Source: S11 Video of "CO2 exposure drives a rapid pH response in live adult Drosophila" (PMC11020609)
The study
The authors use a genetically encoded pH sensor, tpHusion, to follow intracellular pH in ovarian follicle cells of living, intact adult female flies given CO2, and compare control flies with flies lacking Imaginal disc growth factors (Idgfs).

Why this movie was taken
It is one of the control flies (y w;; tpHusion). The fly is glued ventral side down in a CO2 chamber, slightly flattened, and imaged by confocal microscopy through the abdominal cuticle. The sensor is expressed ubiquitously and tethered to the plasma membrane. Green is superecliptic pHluorin (brighter at higher pH); magenta is FusionRed (relatively insensitive to pH). Single merged panel. The yellow outline marks the region of main-body follicle cells of an egg chamber where each channel's average intensity was measured. 100% CO2 is turned on at 1 min and off at 2 min. Frames are 15 s apart, from 00:00 to 10:00 min:sec. Scale bar 50 µm.

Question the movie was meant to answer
Do the green and magenta signals in the follicle cells change over the recording, and if so when and how?

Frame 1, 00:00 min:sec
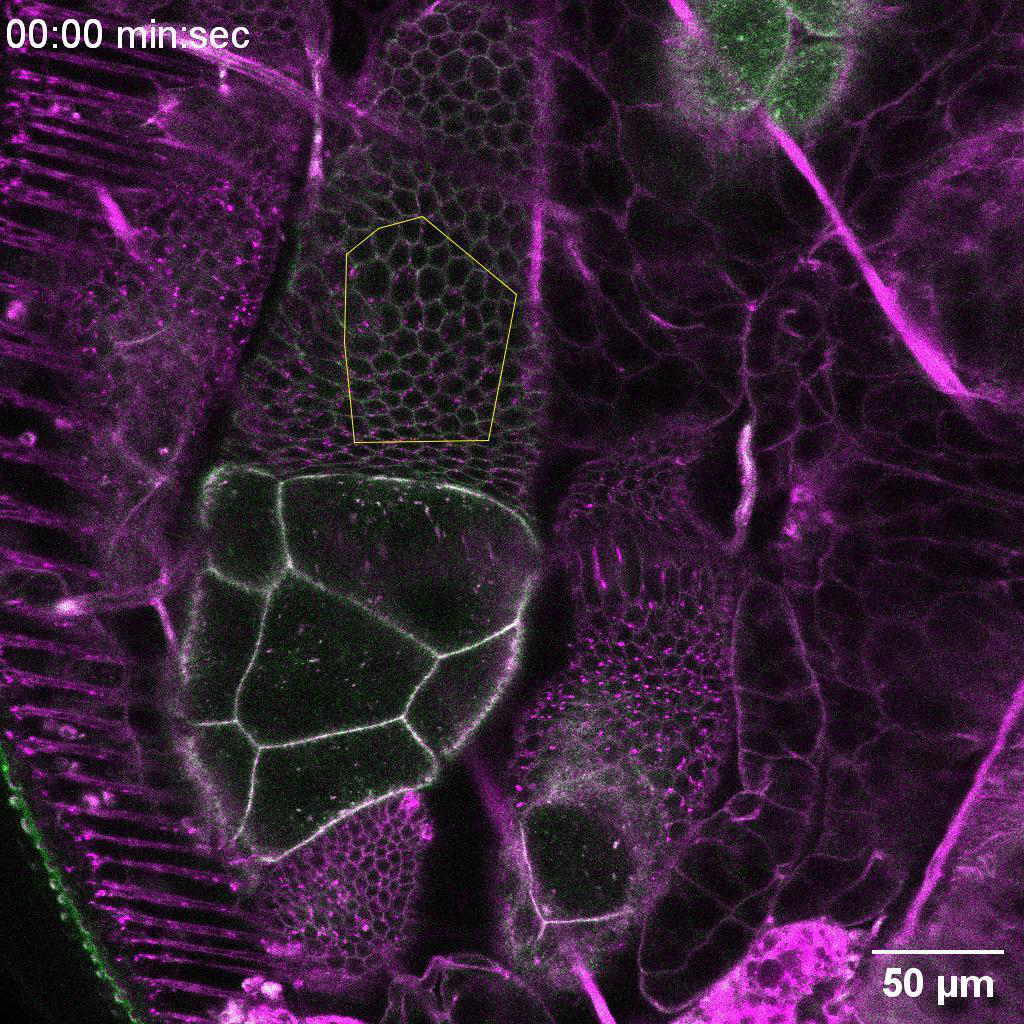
The ovary of this living fly has not yet met the gas, so its follicle cells show their starting intracellular pH. The outlined cells belong to the main-body epithelium of what looks like a stage 10 egg chamber: a tight honeycomb that covers the oocyte and later secretes eggshell. Next to it lie the huge nurse cells, which supply the oocyte through cytoplasmic bridges. Neighbouring egg chambers, striated muscle and large polygonal cells, probably fat body, surround them.

Cells normally hold pH steady through buffering and by moving acid and bicarbonate across their membranes. CO2 should reach them through tracheae and hemolymph, cross membranes and hydrate to carbonic acid, releasing protons. Acidification would dim pHluorin while leaving FusionRed comparatively steady; pure CO2 also removes oxygen. Switching it off then tests recovery.

Now, pHluorin and FusionRed both trace the follicle cell borders, and both are strong on nurse cell membranes, so the sensor is unquenched there. FusionRed-rich puncta in a neighbouring chamber's follicle cells are probably acidic endosomes or lysosomes, where pHluorin would be quenched. Differences between tissues may reflect expression or imaging depth as well as pH, so each cell's change from its own baseline is the useful measure.

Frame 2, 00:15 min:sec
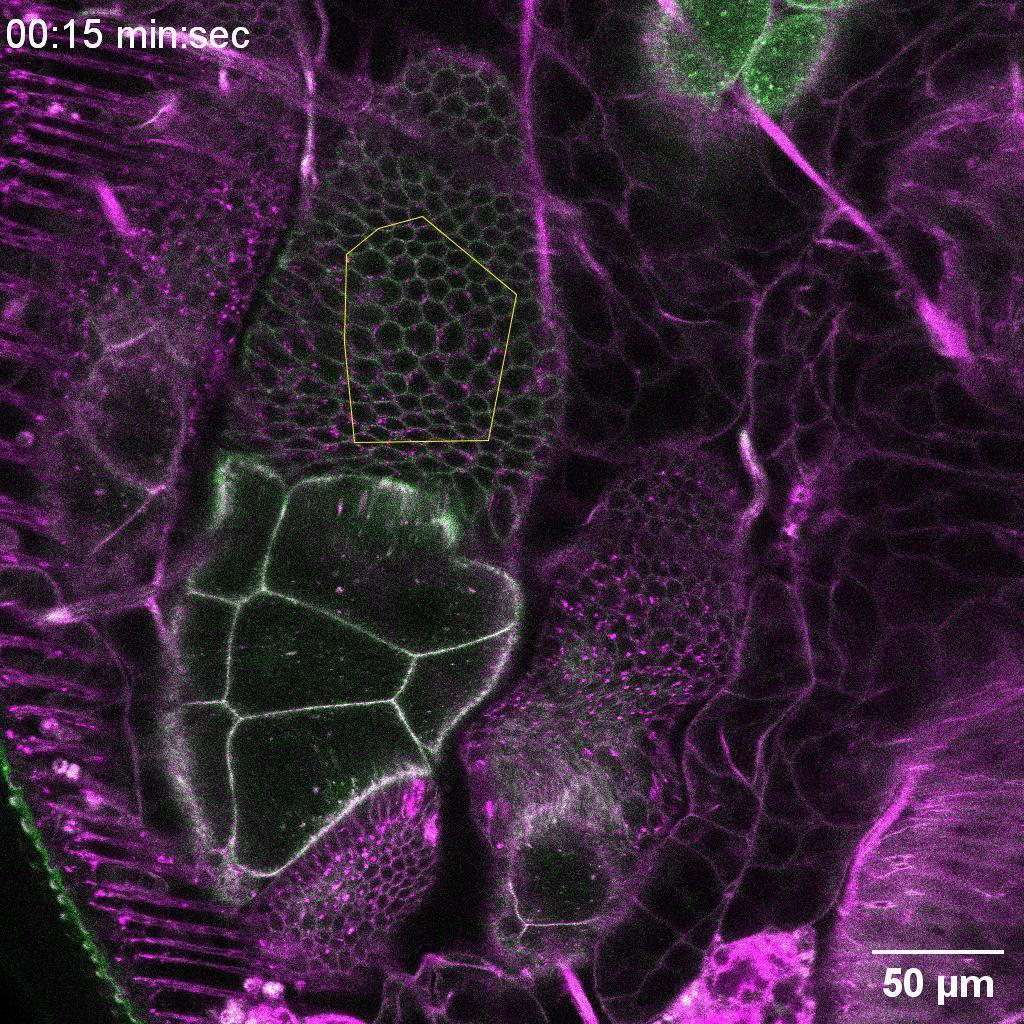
The ovary is mechanically active before any gas arrives. The nurse cell cluster changes outline, the neighbouring egg chambers shift and the main-body follicle cells slide beneath the outline. The dent in the nurse cell border near the oocyte end is not a simple shape: puncta beside it are drawn into streaks, so the cells were probably moving fast while those lines were scanned. In Drosophila, circular muscle around each ovariole and a muscular mesh around the ovary contract spontaneously (PMC1526757). Those contractions probably drive this, with gut or body-wall movement pushing too: a large FusionRed-rich organ, perhaps gut, has bulged in beside the presumed fat body.

The follicle cells keep their honeycomb and show no acidification. Their pHluorin is nearly a fifth stronger than at 00:00 while FusionRed hardly changes. Sliding brings different cells under the outline, but a slight rise in pH is also possible; nurse cell membranes brighten in both signals without favouring pHluorin. Any CO2 response will have to exceed this variation, and comparing pHluorin with FusionRed in the same cells helps separate pH from motion.

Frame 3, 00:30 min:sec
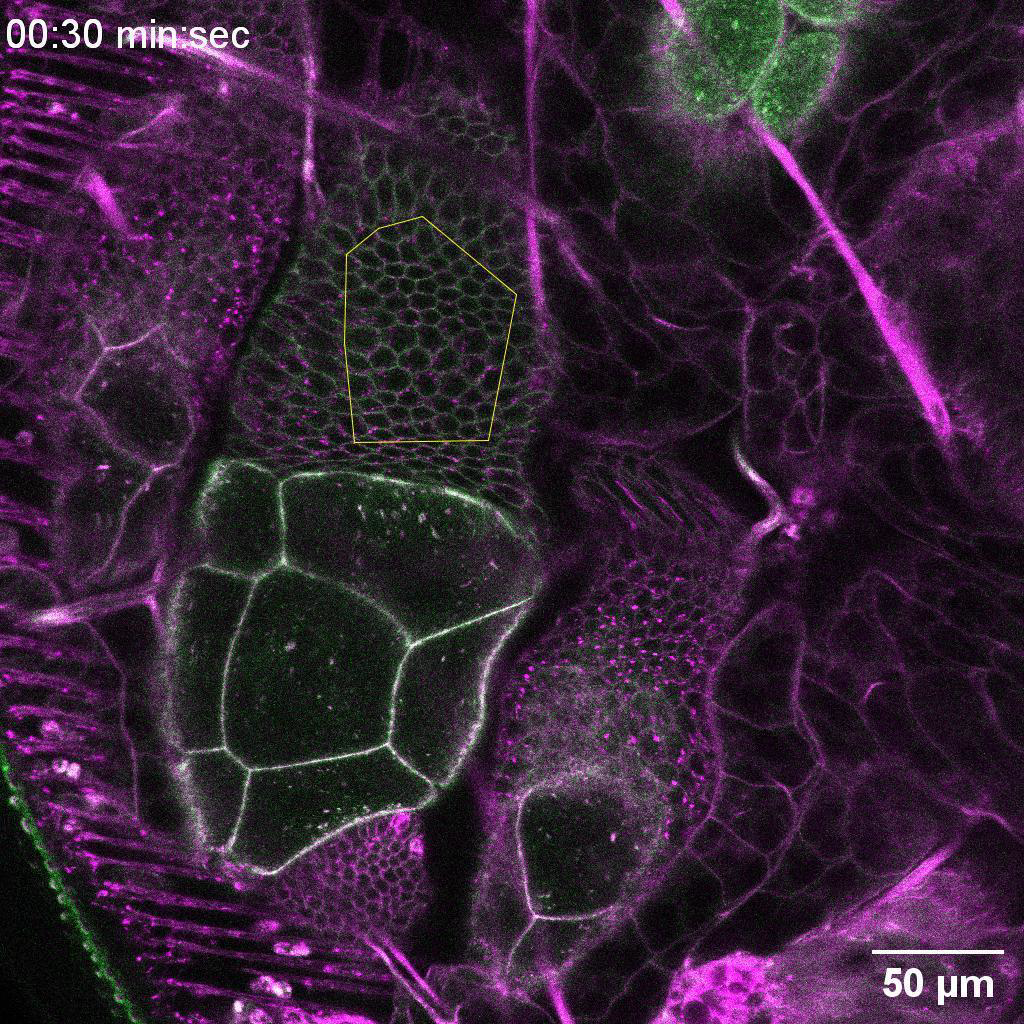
The ovary is still moving under its own power before CO2, and the nurse cell cluster again has a smooth, rounded outline against the main-body epithelium. The dent and streaked puncta of 15 s ago are gone, which fits a brief muscle-driven movement, not growth or nurse cell dumping, which in other studies takes many minutes and shrinks the cluster. Because ovarioles can contract about ten times a minute (PMC1526757), several contractions may pass between frames. In the neighbouring chamber, follicle cell outlines and their puncta are drawn into oblique parallel streaks at one end. This is probably fast movement during the line scan rather than fibres of its sheath. A germline cell there shows a larger profile as the chamber shifts through the focal plane. The presumed gut has partly withdrawn, while a FusionRed-rich strand nearby, probably muscle, runs straighter and farther.

The outlined follicle cells slide slightly but keep their honeycomb. Their pHluorin and FusionRed both match the previous frame, so baseline pH is holding despite the mechanical disturbance.

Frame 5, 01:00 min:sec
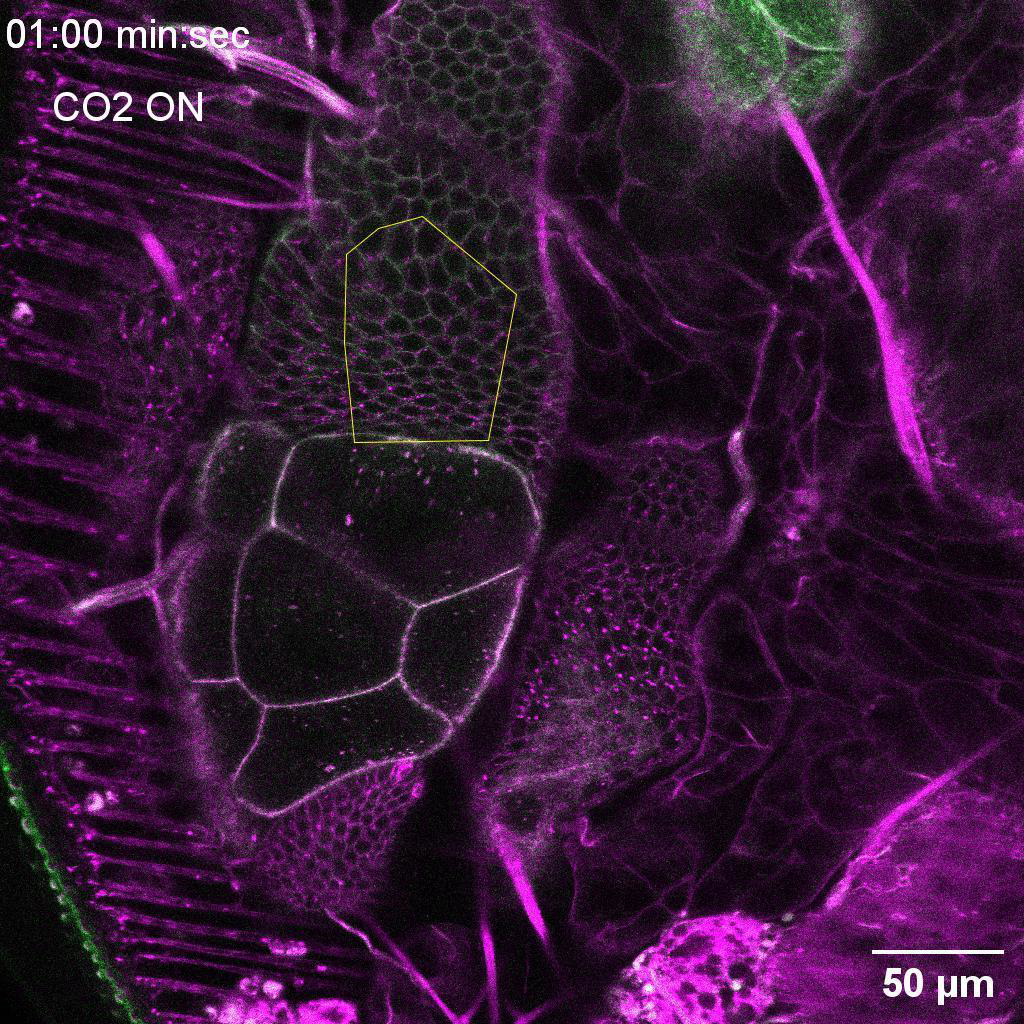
CO2 is probably beginning to acidify the egg chamber within the same frame that marks its onset. Between 00:45 and 01:00 nurse cell membranes lose about half their pHluorin, and their internal haze falls by a similar share. The main-body follicle cells lose a little under a fifth. FusionRed still marks these membranes at nearly its earlier strength, and the green-channel signal along the cuticle is unchanged, so lost focus or lost detection is a poor explanation.

The nurse cells need not have acidified first. The loss of pHluorin relative to FusionRed grows steadily across all tissues in the order the lines are scanned, and the nurse cells are recorded after the measured follicle cells. Acidification is therefore probably under way during the scan. So fast a change fits CO2 arriving by tracheae and hydrating inside cells, with carbonic anhydrase probably helping, better than slower acid build-up from oxygen lack.

The ovary has kept moving: the nurse cell cluster was pinched at its far corner at 00:45, then rounded out, while the epithelium slid so that the outline now reaches the nurse cell border. It therefore samples partly different follicle cells, making one frame provisional.

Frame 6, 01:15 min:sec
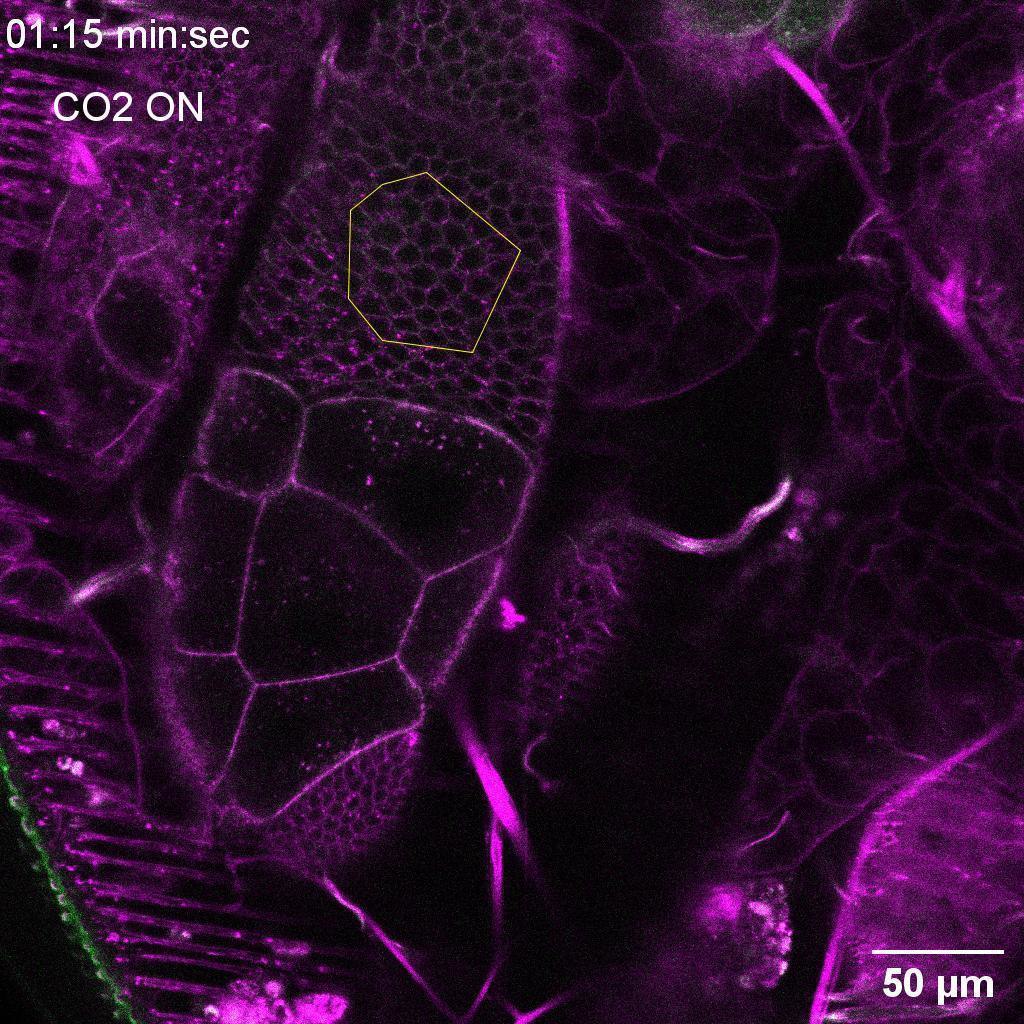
Acidification is deepening through the egg chamber as CO2 continues. The nurse cell membranes are now down to about a quarter of their pre-gas pHluorin, so FusionRed dominates them. The main-body follicle cells keep about two fifths of theirs, with FusionRed unchanged. This strengthens the provisional reading at 01:00: proton production from hydrating CO2 is probably outrunning buffering and acid export. In other work, CO2 anaesthesia makes fly hemolymph more acidic (PMC4609961), so acid may load cells from outside too. The cuticle and a pale strand, perhaps a trachea, keep their green-channel signal, probably partly autofluorescence, so detection has not failed.

The organs also rearrange sharply. The neighbouring egg chamber largely leaves the focal plane, opening a dark, probably hemolymph-filled gap, and the presumed fat body now shows rounded lobes. Abdominal or ovarian muscle contraction probably drives this; whether CO2 or hypoxia provoked it is unclear, since movement preceded the gas.

The outline has been redrawn, smaller and away from the nurse cell border, to stay within main-body cells.

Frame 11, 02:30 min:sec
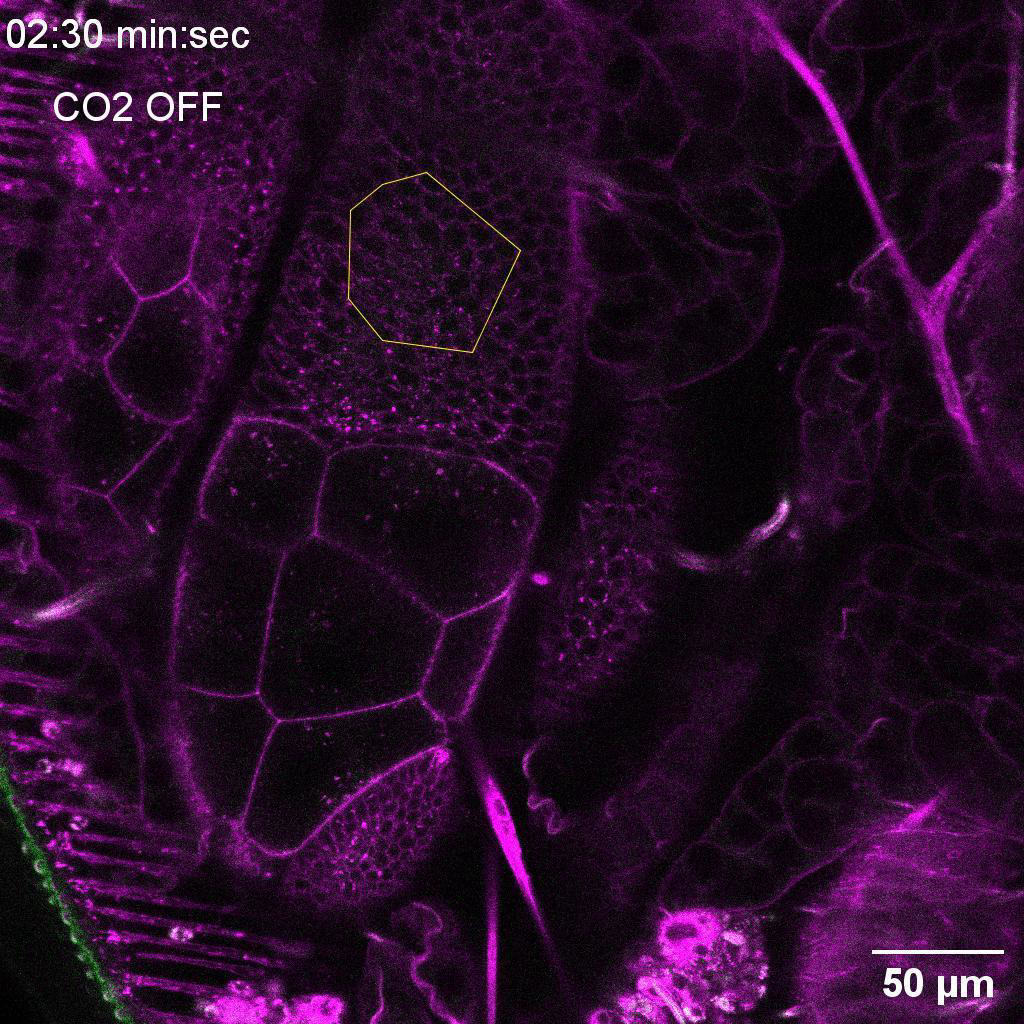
The follicle cells reach their most acidic reading as CO2 goes off at 02:00, and the first small recovery follows within the next two frames. Their pHluorin, two fifths of the pre-gas level at 01:15, falls to about one fifth by 01:45 to 02:00, while FusionRed keeps more than nine tenths of its strength. By 02:30 pHluorin is back to about a quarter. Nurse cell membranes bottom out near an eighth and edge up as well. The borders in the outlined region are soft throughout, but FusionRed does not rise with pHluorin, so focus does not explain the upturn. CO2 probably lingers in chamber, tracheae and hemolymph, so proton production declines only gradually.

The organs also quieten: after an early shift, the egg chambers mostly hold their shape and drift slightly. In Drosophila the ovariole muscle contracts on its own rhythm and receives no nerve fibres (PMC1526757). A direct effect of CO2, acidity or oxygen lack on that muscle is therefore likelier than a block at its nerve endings. CO2 does block glutamate receptors at other fly neuromuscular junctions (PMC4609961), which may still the body wall. By 02:30 some neighbouring tissue shifts again, too little to call recovered contraction.

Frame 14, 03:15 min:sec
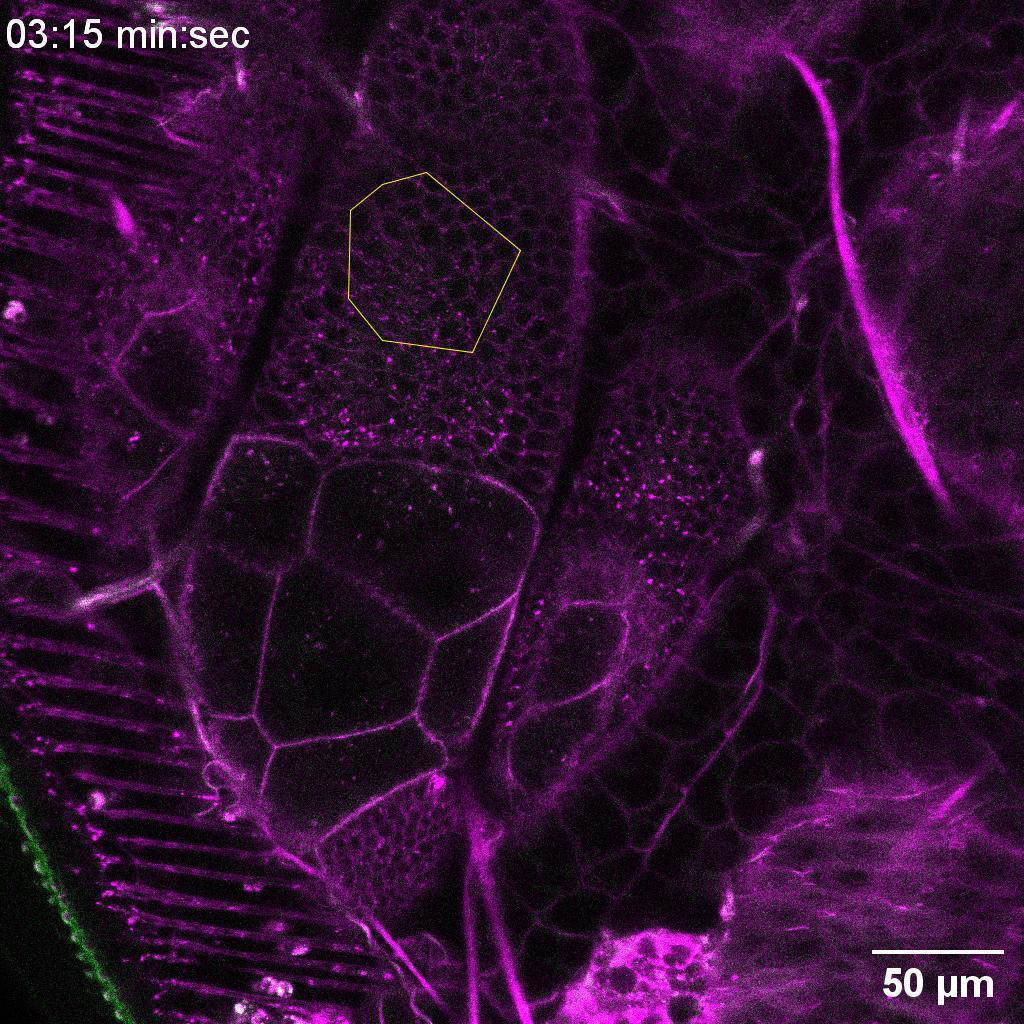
The follicle cells are still strongly acidified 75 s after CO2 was turned off, but pH recovery is already under way. Their pHluorin has crept up in every frame since 02:15 and now stands near 30% of the pre-gas level, from about 19% at 02:00; FusionRed has not risen. Nurse cell membranes have about doubled from their low, to a quarter of the pre-gas level. FusionRed still dominates the honeycomb, so the change is easy to miss. Recovery is slow rather than delayed: CO2 probably has to wash out of chamber, tracheae and hemolymph while proton consumption and acid export raise pH.

The organs move over the same period. The neighbouring chamber's follicle cells, then its germline cells, come into the focal plane, while presumed fat body fills the dark gap. More striated body-wall muscle appears near the cuticle, and the nurse cell cluster narrows at its far end. This shift lacks the earlier quick pinching and probably reflects changing body-wall tone or hemolymph pressure, perhaps returning muscle activity.

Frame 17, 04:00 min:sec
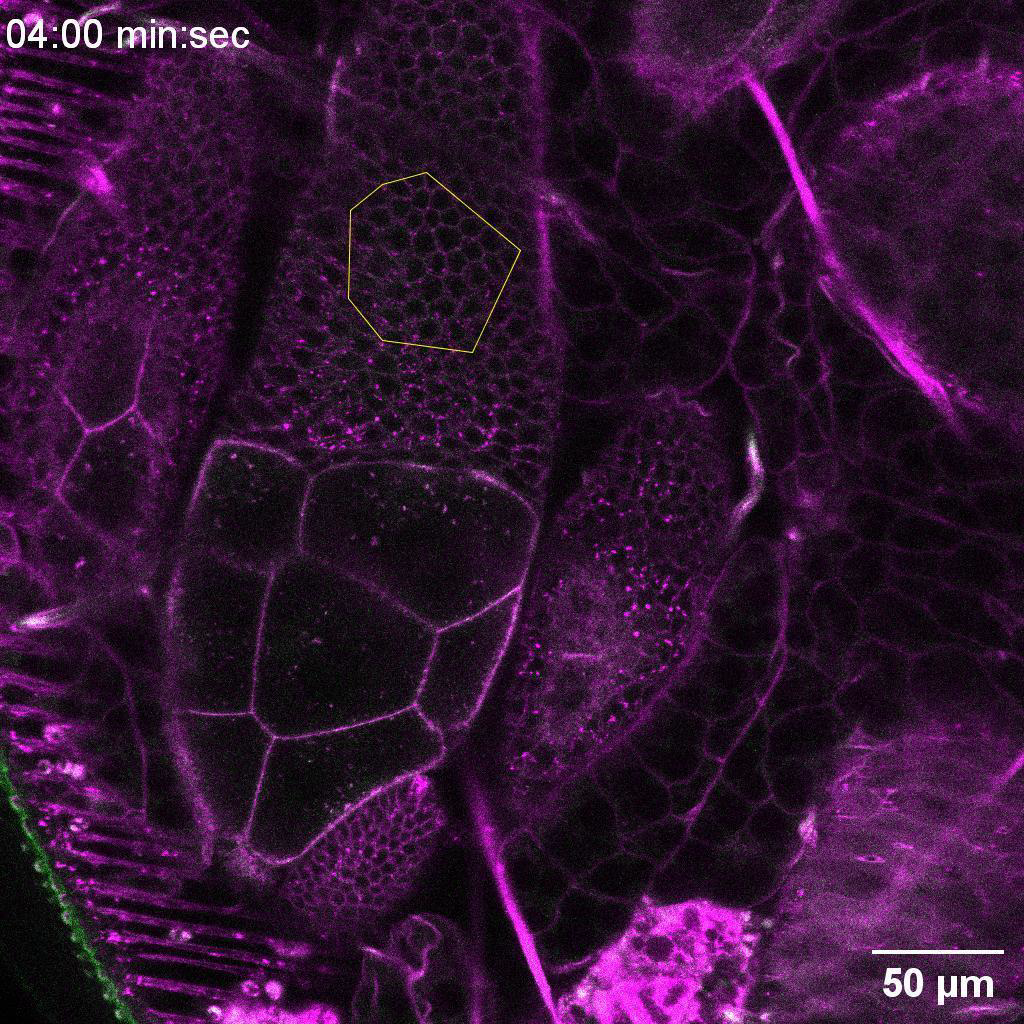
The egg chamber's pH recovery becomes visible by eye about two minutes after CO2 went off. The outlined follicle cells now carry about two fifths of their pre-gas pHluorin, up from 30% at 03:15, and nurse cell membranes about a third. FusionRed stays level or falls slightly in both, so sharper focus is not the cause: focus should strengthen both signals. As CO2 washes out, carbonic acid formation should reverse and consume protons, while membrane acid export may help; Na+,H+ exchangers and proton pumps have been reported in egg chambers of these stages (PMC4302609). Most of the lost pHluorin has yet to return.

The organs are moving again: between 03:30 and 03:45 the nurse cells' far end rounds out, and the neighbouring chamber on the inner side moves back through focus so that its follicle cells replace its germline outlines. A muscle-like strand tilts beside the presumed gut. Returning muscle activity or changing hemolymph pressure could drive this.

